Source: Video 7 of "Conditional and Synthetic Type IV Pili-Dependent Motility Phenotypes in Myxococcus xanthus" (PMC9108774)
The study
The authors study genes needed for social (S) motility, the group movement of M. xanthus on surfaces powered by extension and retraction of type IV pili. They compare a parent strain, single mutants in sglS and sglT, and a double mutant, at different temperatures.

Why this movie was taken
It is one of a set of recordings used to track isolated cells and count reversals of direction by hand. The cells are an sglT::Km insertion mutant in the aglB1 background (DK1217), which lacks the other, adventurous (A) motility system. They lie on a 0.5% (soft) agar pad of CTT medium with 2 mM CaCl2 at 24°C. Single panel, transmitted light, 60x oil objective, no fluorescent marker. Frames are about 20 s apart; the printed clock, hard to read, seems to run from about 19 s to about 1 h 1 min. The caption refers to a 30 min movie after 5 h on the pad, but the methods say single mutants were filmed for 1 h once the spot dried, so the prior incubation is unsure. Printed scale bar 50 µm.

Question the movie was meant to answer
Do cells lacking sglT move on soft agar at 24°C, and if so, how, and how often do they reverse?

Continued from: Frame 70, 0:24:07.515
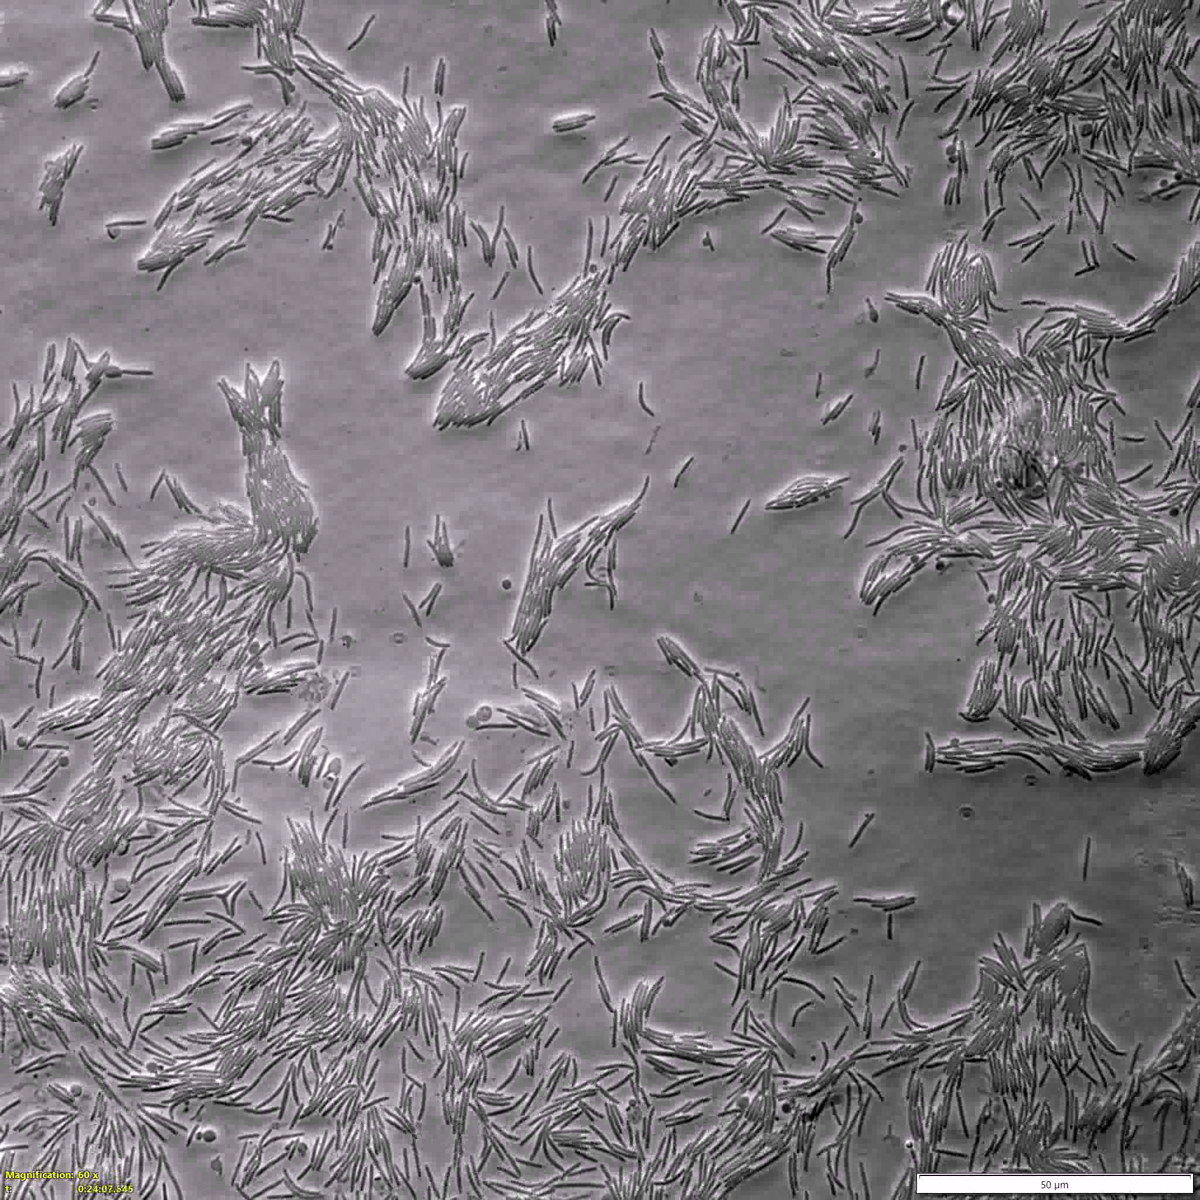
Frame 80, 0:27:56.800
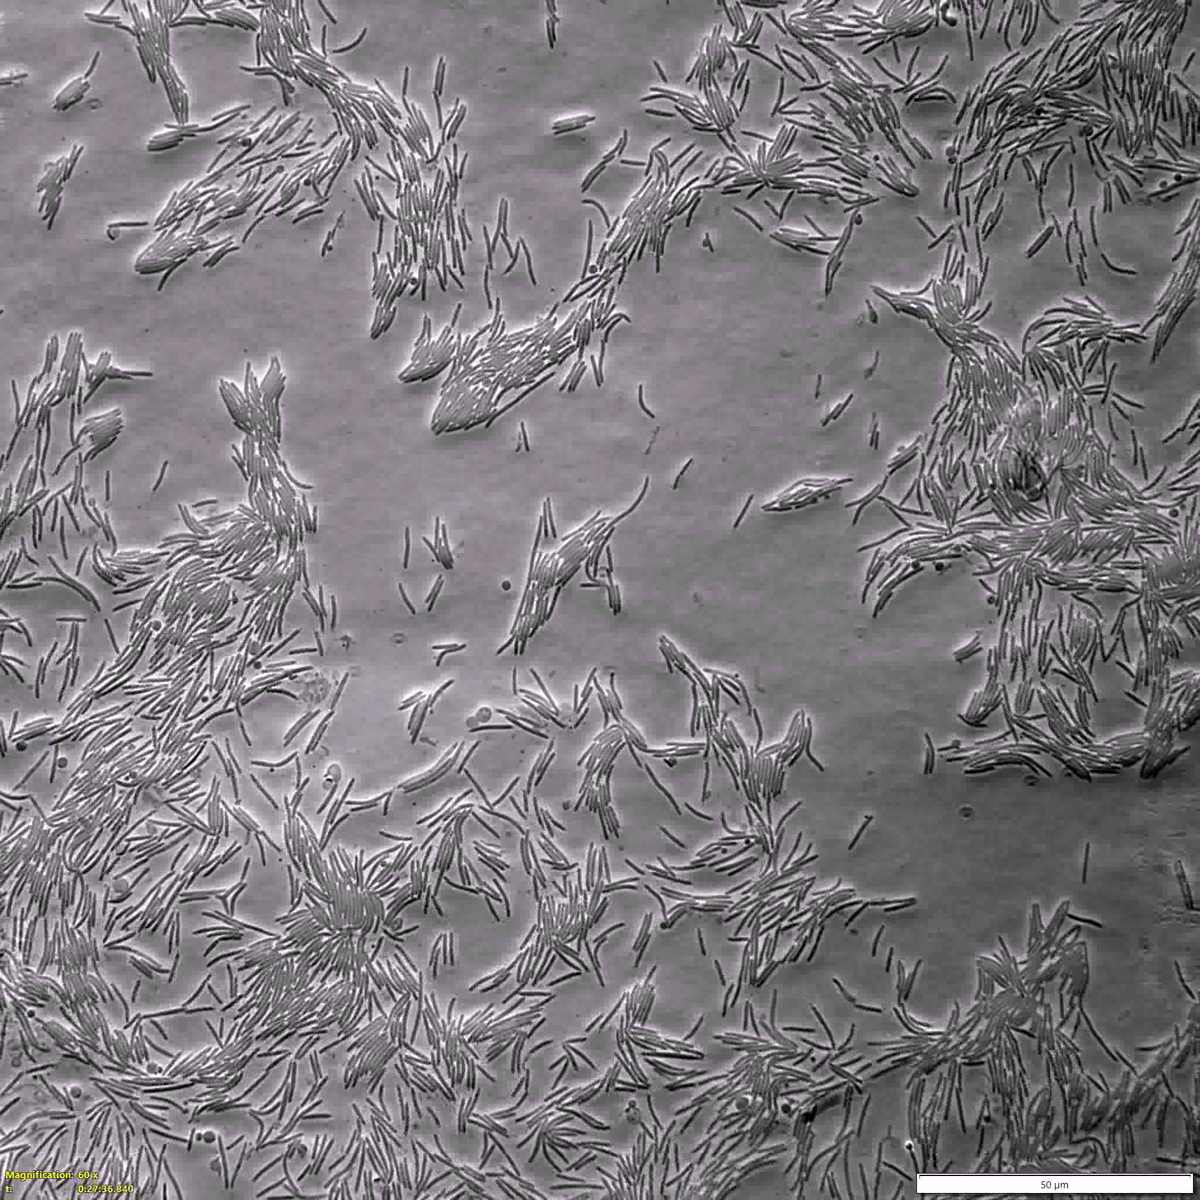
The sglT mutant cells keep making and losing contacts, and over about 3.5–4 min several links reverse. The brush-like hub splays as a few cells in the gap beside it close in on its margin, forming a narrow file toward the large group; short runs between neighbours probably explain this better than drift. In that group, a rounded whorl straightens into parallel bands, so swirling order is as temporary as the streams.

Elsewhere, the file joining the small cluster to the upper raft disappears again. In the opposite network, the curved stream to its neighbour splits, while the compact knot at its top opens and cells string out toward the group above. Well-isolated cells and clusters still hold position.

In an open hole of the network, one cell runs about 9 µm across bare agar in about 3 min with no visible contact for much of the way. Nearer the hub, another cell stalls and then backs almost 4 µm in under a minute. Both fit pilus pulling over short gaps, and the second fits a reversal. Pulling in uncoordinated directions, with reversals, would let cells exchange places actively with little net spread.

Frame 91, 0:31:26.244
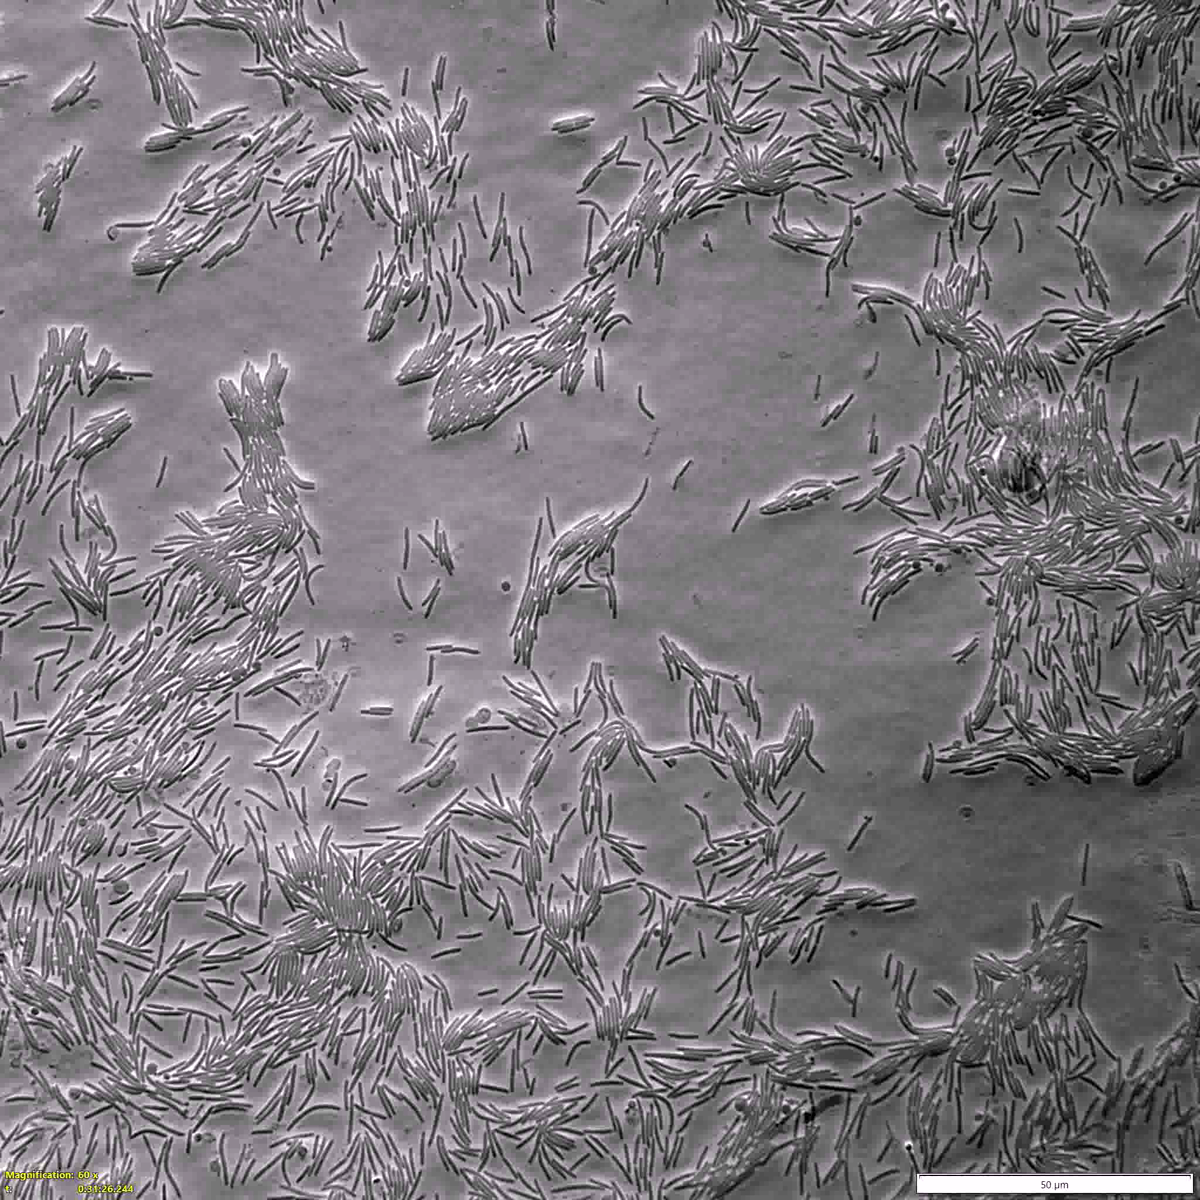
The sglT mutant cells are gathering inward again. The hub that had splayed repacks over about 3.5 min into a broad brush of parallel cells along its upper flank, and below it cells align into an arching stream leading away from the centre.

One narrow file in the gap above the hub does not last: within the first minute or so its cells slide up onto the short bundle at its far end, which then stays almost still. This quick shortening, followed by a stall, fits pilus retraction between neighbours better than steady drift, though pili are not visible. Nearby, two cells of a V-shaped pair fold into a staggered line within about a minute but barely travel, and a cell then leaves the neighbouring cluster and comes to rest against the pair.

Elsewhere, cells string out between two upper rafts, and the arched bundle in the opposite network straightens. Well-isolated cells still hold position. The cell that had crossed the open hole of the network stops and backs almost 8 µm along the same line over about 3.5 min, leading with the opposite pole. No neighbour visibly draws it out, so a pilus polarity reversal is the likeliest cause.

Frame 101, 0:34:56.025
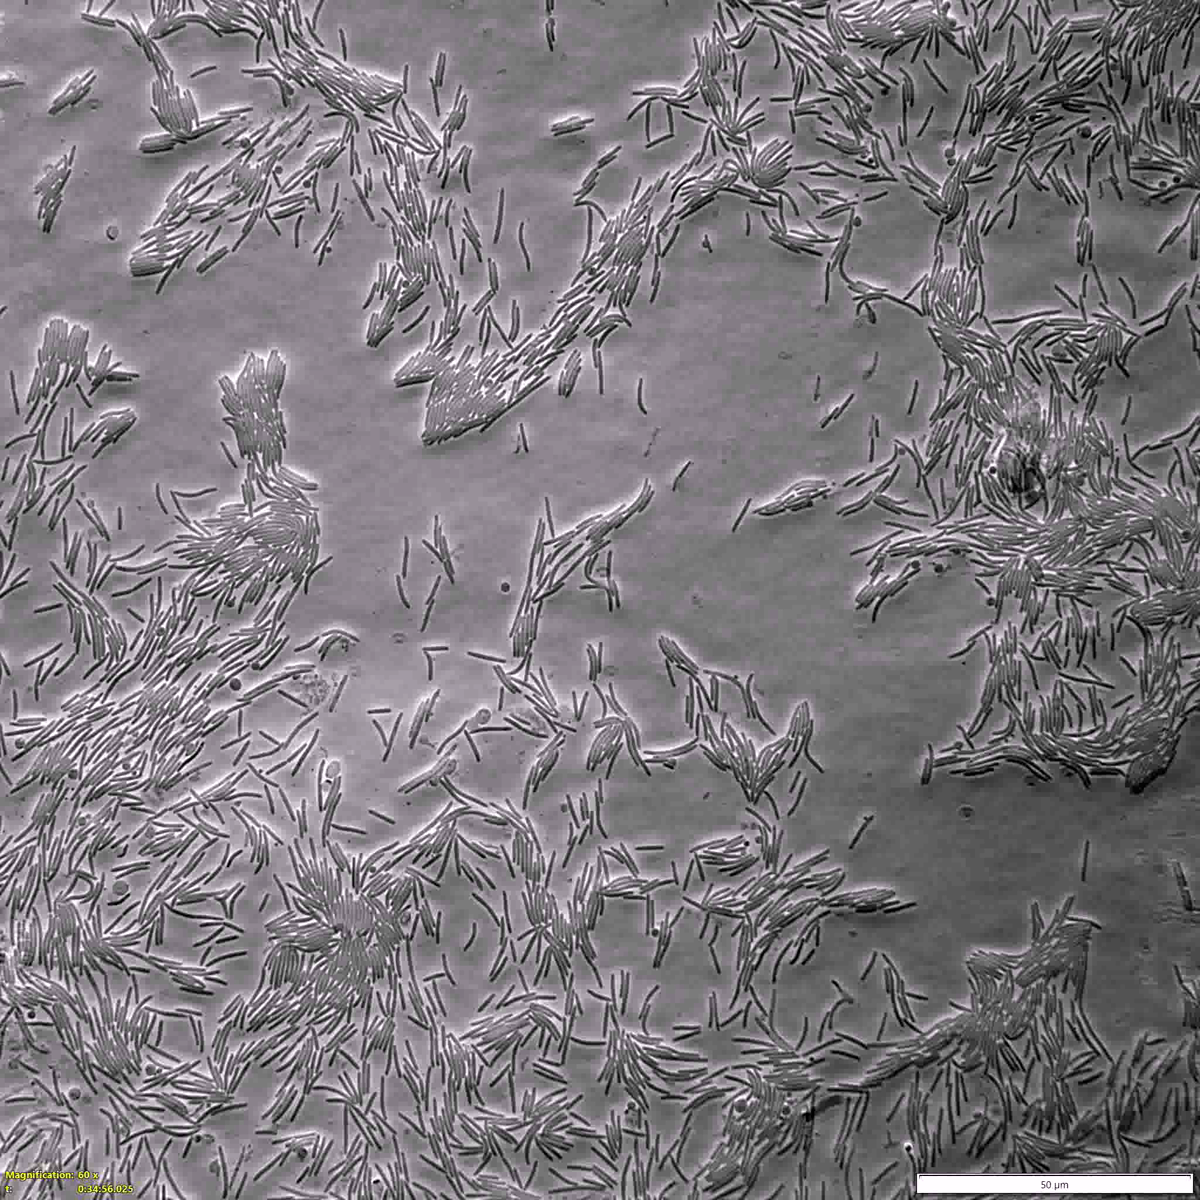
The sglT mutant cells send a narrow file out of the hub while other streams come apart. Within roughly the first half of this 3.5 min interval, cells string from the hub's upper flank to a small rounded body on the open agar, and the file still stands at the end. Its cells probably pull on that body or on each other, though some may be towed. Below the hub, the arching stream thins and splits, so the inward packing does not keep its outgoing stream intact.

The central island opens from a compact spindle into thinner arms, and its lower tip regains contact with the network below, a link lost early in the movie. A new file also bridges the upper group and the opposite network. The tall raft's tip packs into a block above a narrowed neck, while cells beneath curl into a whorl.

Late on, a lone cell gains a partner and forms a V, fitting short-range, partner-dependent movement. Well-isolated cells and clusters stay put. At the edge of an upper raft, a single cell shuttles along its own axis, about 2 µm out, 2 µm back and out again within 3 min, so cells near neighbours can change direction more than once without getting far.

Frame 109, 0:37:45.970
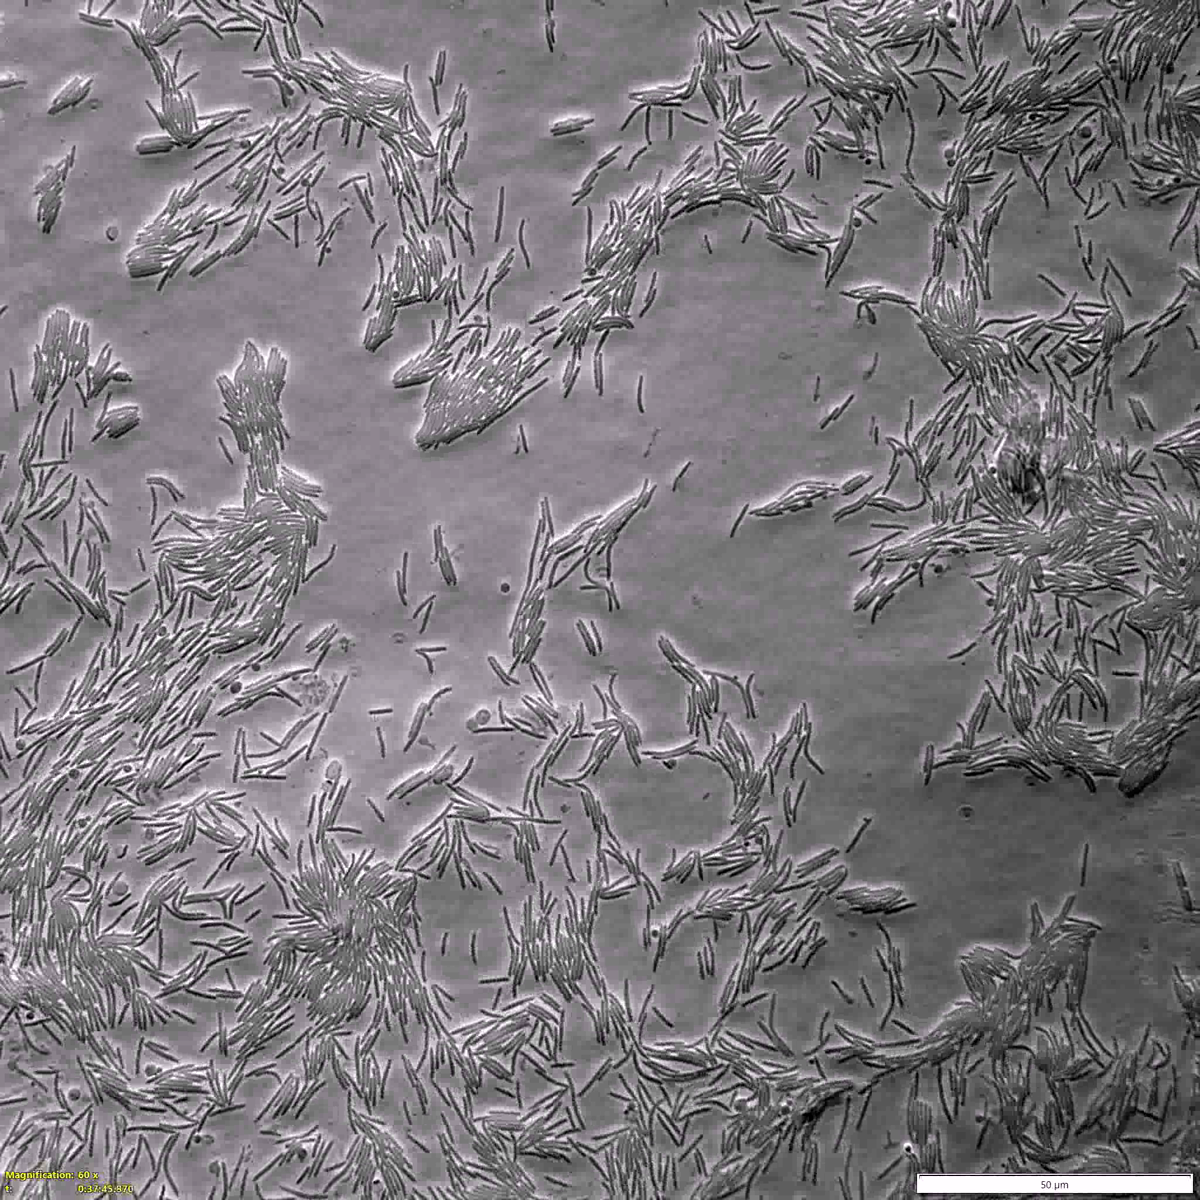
The sglT mutant cells are still trading one connection for another, and over just under 3 min some links fail while others thicken. The arched stream beside the hub breaks up: some of its cells splay into a fan, while others align into a dense band of parallel rods farther along. Cells lower in the same network form a new curved stream toward the neighbouring group. The hub itself stays dense with cells radiating outward, so contacts can hold a cluster while its branches change.

The bridge between the upper group and the opposite network gains cells and becomes two strands, each several cells thick in places, across the same gap. The long diagonal raft instead thins sharply mid-length, and the whorl under the tall raft opens into curved bands. Uncoordinated pilus pulling probably explains this making and breaking, though towing contributes.

On open agar, a crossed trio or so folds into near alignment without travelling, while well-isolated clusters stay put. Just above the hub, a cell that has run almost 10 µm up to the hub's edge backs off again by about 5 µm along its own axis over about 2 min. A second cell in the hole beside the hub also turns back, so reversal after reaching a group is visible more than once.

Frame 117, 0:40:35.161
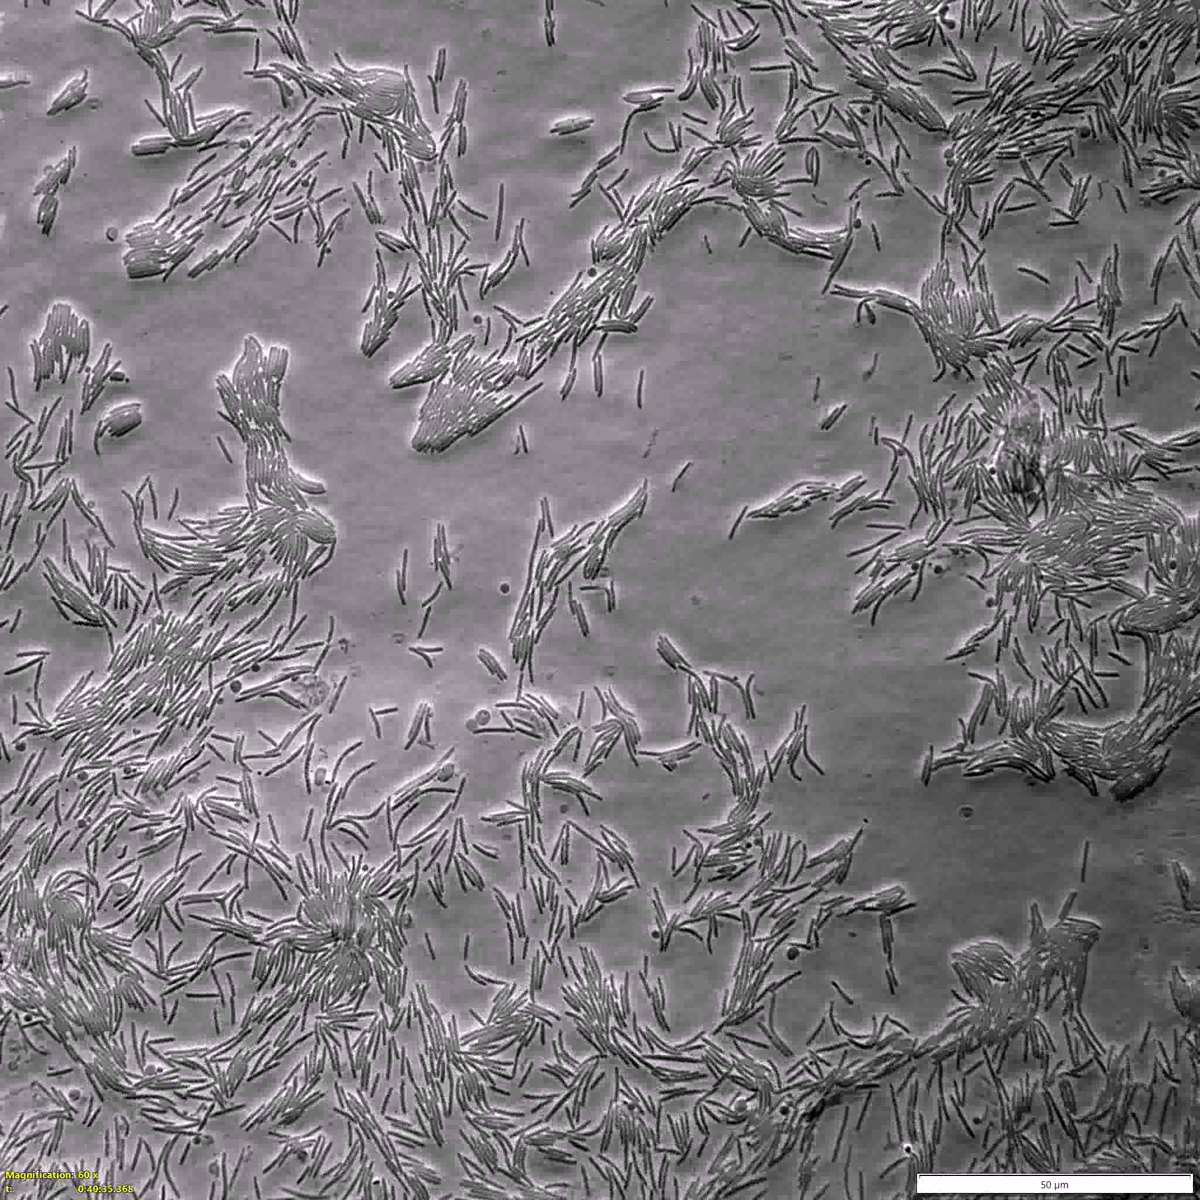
The sglT mutant cells are loosening the hub while regathering elsewhere. Within about the first half of this interval of just under 3 min, the file from its upper flank to the rounded body breaks up into scattered, turning cells. The hub's lower bundles also thin as cells spread downward, leaving a smaller radiating core, so that tether was another temporary contact.

The dense band of parallel rods beyond the hub disperses too, while a new fan packs just below it. Under the tall raft, cells draw into a curved side arm and a compact knot, and the diagonal stream beneath condenses into a broad raft as its link to the knot thins. These changes fit uncoordinated pulling between neighbours better than uniform drift.

On open agar, a lone cell gains a partner in an angled pair, while well-isolated clusters and the outer raft tips barely advance. In a clearing inside the opposite network, a cell that had moved inward pauses for more than a minute, then backs almost 4 µm in about 40 s. Pause and retreat fit a reversal, though the dense neighbours beside it may have pushed or pulled it. Nearness to other cells still seems to govern who moves.

